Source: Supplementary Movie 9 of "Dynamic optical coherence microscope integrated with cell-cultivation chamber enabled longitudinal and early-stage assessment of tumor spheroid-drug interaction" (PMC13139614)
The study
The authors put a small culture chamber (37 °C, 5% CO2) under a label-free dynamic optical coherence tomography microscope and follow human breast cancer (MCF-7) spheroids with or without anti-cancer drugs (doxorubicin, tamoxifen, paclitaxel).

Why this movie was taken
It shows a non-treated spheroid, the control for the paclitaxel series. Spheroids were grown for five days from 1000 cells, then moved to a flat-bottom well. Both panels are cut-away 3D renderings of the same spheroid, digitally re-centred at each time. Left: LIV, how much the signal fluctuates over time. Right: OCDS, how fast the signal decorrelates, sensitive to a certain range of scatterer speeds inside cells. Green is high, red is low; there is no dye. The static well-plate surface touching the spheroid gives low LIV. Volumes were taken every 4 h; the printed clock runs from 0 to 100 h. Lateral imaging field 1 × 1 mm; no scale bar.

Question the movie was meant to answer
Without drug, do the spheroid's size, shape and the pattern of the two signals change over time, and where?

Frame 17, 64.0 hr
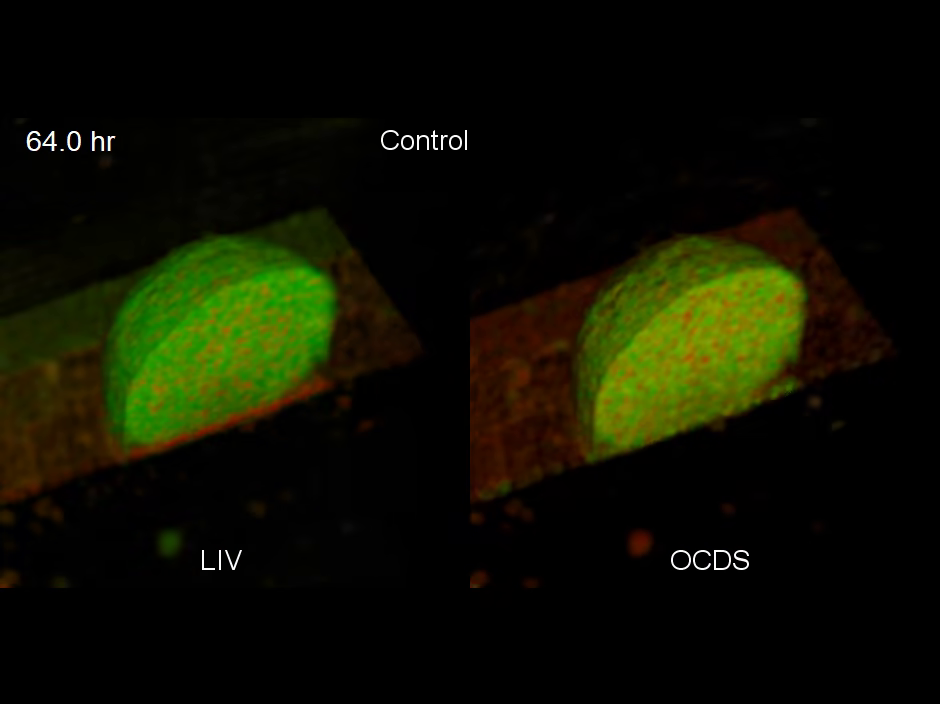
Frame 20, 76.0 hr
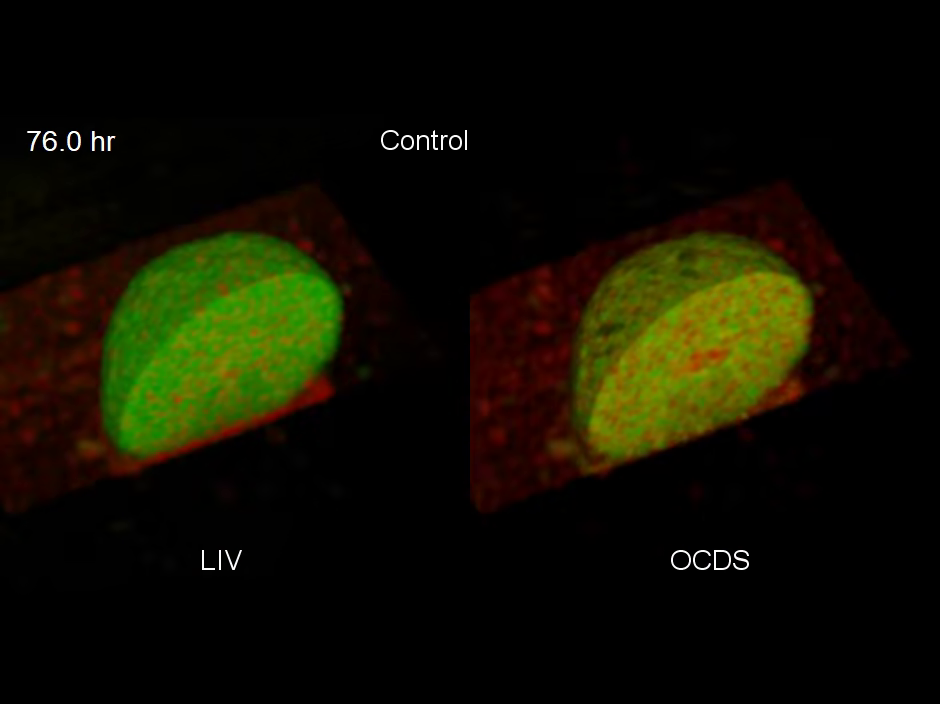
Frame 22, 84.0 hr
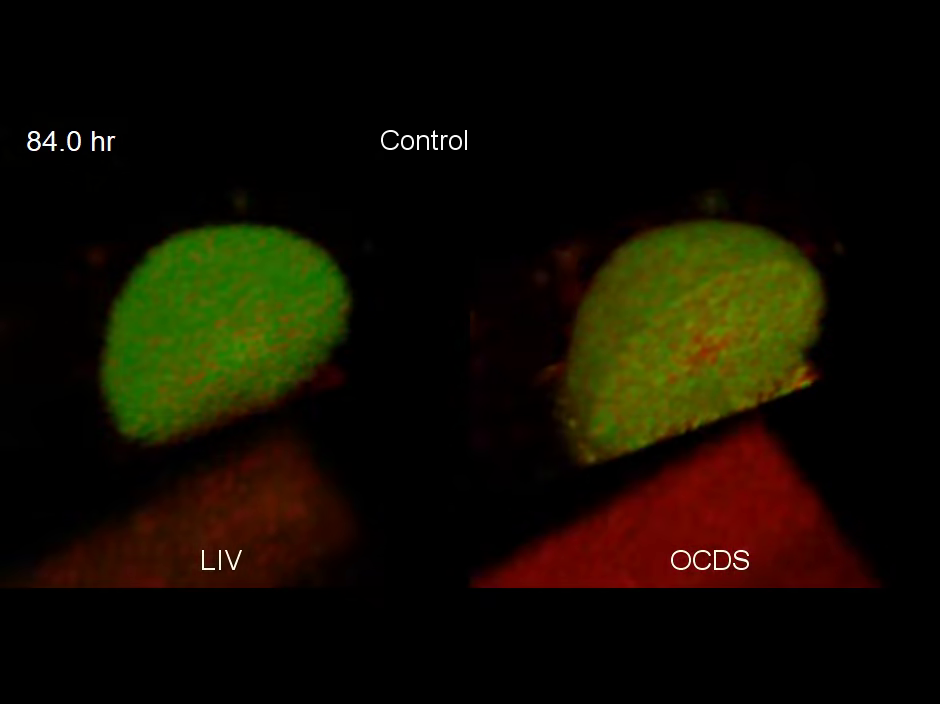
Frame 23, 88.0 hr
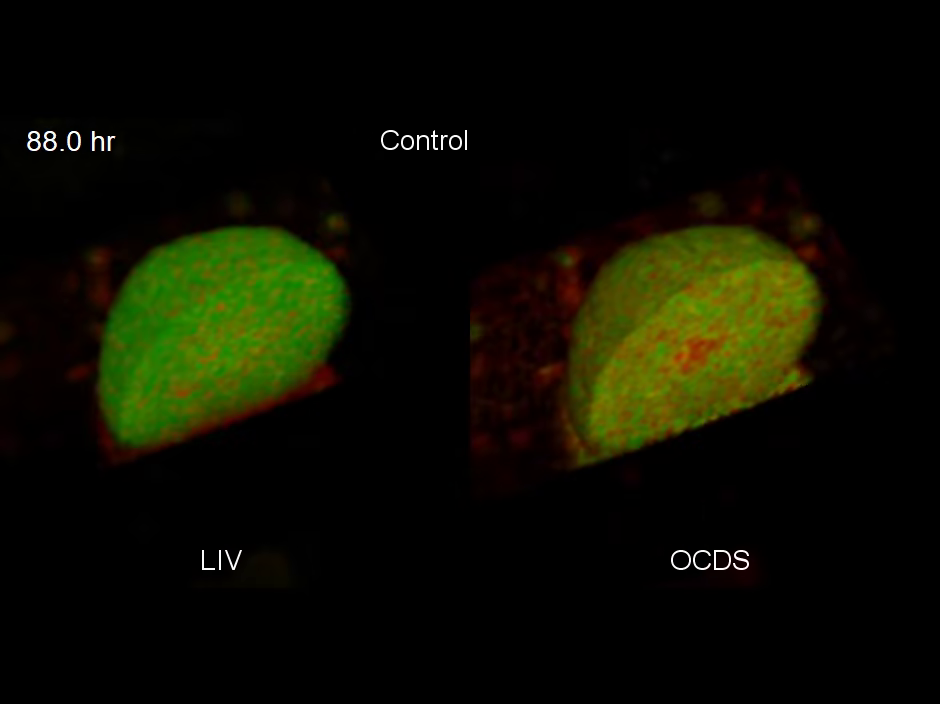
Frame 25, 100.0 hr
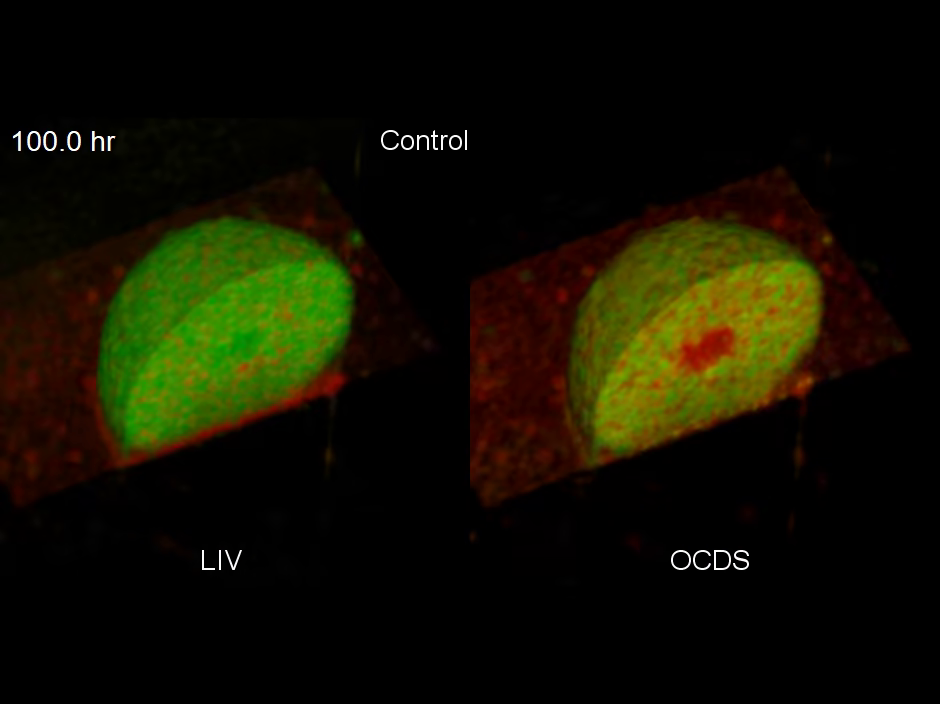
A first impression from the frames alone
Late untreated core is low in OCDS but uniformly high in LIV. Frames: the central low-OCDS patch is dense and clear-edged at 100 h, while the same place in LIV is a uniformly high patch without low grains. Knowledge: LIV reports fluctuation strength, and OCDS responds only to a certain speed range, so low OCDS alone does not mean stillness. Earlier work with this method read low OCDS with strong fluctuation as motion too fast for OCDS and suspected ongoing necrosis (PMC10505213, cited in the notes). Inference: the core cells probably contain faster or less constrained scatterers, perhaps as membranes and cytoskeleton fail. This would be a dying stage with more detected fluctuation rather than less. Treating low OCDS as simple inactivity would misread this control. The notes report that two other untreated spheroids end low in both signals, so this one may show an earlier stage.

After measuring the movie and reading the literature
Fast-moving material in spheroid core, already reported
Near the end of four days, the centre of this untreated tumour spheroid looks 'slow' in one motion measure but strongly active in another, and the authors themselves report this and show with a third measure that material there moves fast, which they suggest is due to dying cells.

An untreated breast cancer spheroid followed for four days develops a changed centre near the end. The first reader saw that it is low in OCDS, the speed-sensitive signal, but high in LIV, the fluctuation signal. The pixels agree for this one spheroid. At 100 h the core scores 0.21 against 0.49 around it in OCDS, and 0.79 against 0.63 in LIV. The same outline moved to 174 other positions never exceeded 0.72 in LIV.

Two findings narrow this. OCDS starts falling at 76-84 h, but LIV exceeds the surroundings clearly only in the last two frames. In the flat section of the same spheroid the LIV change is subtle.

The pattern is not general. It repeats in 1 of 4 other movies opened, the 0.1 µM paclitaxel spheroid, and in the second 0.1 µM spheroid in the supplement. The second control of that series has a small low-OCDS patch without a clear LIV rise. Controls of the other two series have low-LIV cores, 4 of 4 by eye, two measured.

The best explanation is motion too fast for OCDS, which reads correlation only from about 205 ms onward. The authors made the stronger test: from the same raw data, newer measures give many moving scatterers and high speed in this core and in the 0.1 µM core. Low signal is an unlikely cause, because dimmer regions nearer the plate look ordinary, although raw intensity is not available.

What is seen is a fast-fluctuating centre. That its cells are dying is inferred; there is no death stain here. Membrane or cytoskeletal failure is untested, as is the authors' own hypothesis of leaked components moving randomly. The reader's idea of an earlier stage of cores that end low in both signals is not supported: in two such controls LIV stayed below the surroundings while OCDS fell. What happens after 100 h is unknown.

The finding is in the source paper. Its Results describe the high core LIV, Fig. 5 marks the core in both signals, and supplement Section 4 interprets it much as the reader did. The group's 2023 paper had already read low OCDS at spheroid centres as activity too fast for the method. What remains is the order of the two changes in two spheroids, a small detail that may be a batch effect.

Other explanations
(1) Still or inactive core: against it high LIV and published high swiftness; about 0.03. (2) Low signal-to-noise: noise could give high LIV, low OCDS and high swiftness together. Against: at 100 h the core is bright (142), whereas patches 40-50 px nearer the plate are dimmer (99-108) yet show ordinary OCDS (0.50-0.51) and LIV (0.60-0.61). Rendered brightness is not raw intensity, so about 0.05. (3) Rendering, cut or colour-scale artefact: the display does compress LIV, but the change grows over 84-100 h, repeats in MOESM10 and appears in another algorithm; about 0.02. (4) Fast motion in stressed but living cells: not excluded; about 0.2. (5) 'Earlier stage' of cores that end low in both signals: not supported in 2 of 2 such controls measured, whose LIV stays below the ring while OCDS falls. A later fall of LIV in this spheroid after 100 h is untested.

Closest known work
Nearest is the source, PMC13139614 (passages, figures and supplement opened): same spheroid, same observation, same general reading. Next PMC10505213 (passages opened): same method; low OCDS read as motion too fast, suspected necrosis; high-LIV, low-OCDS centre in HT-29, MCF-7 centre low in both; separate spheroids per time point. PMC10858208 (passages opened): MCF-7 control centres low in both, read as necrotic. PMC8606131 (passages opened): MCF-7 low-LIV, low-OCDS core compared with dead-cell stain. The aLIV/swiftness paper cited in the supplement was not found by search and not read. Left as new: only the order of the two changes over time, in two spheroids.

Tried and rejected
Stillness: rejected by LIV and published swiftness. 'Earlier stage': not supported in 2 of 2 controls. Dim-signal artefact: dimmer patches nearer the plate do not show the change. First core mask for MOESM5 fell off the spheroid; discarded and redone. For MOESM11 a fixed central disc was used since no dense patch exists. Positive control for the measure: it finds the visibly low-LIV core in MOESM1 (0.38 against displaced range 0.49-0.71).

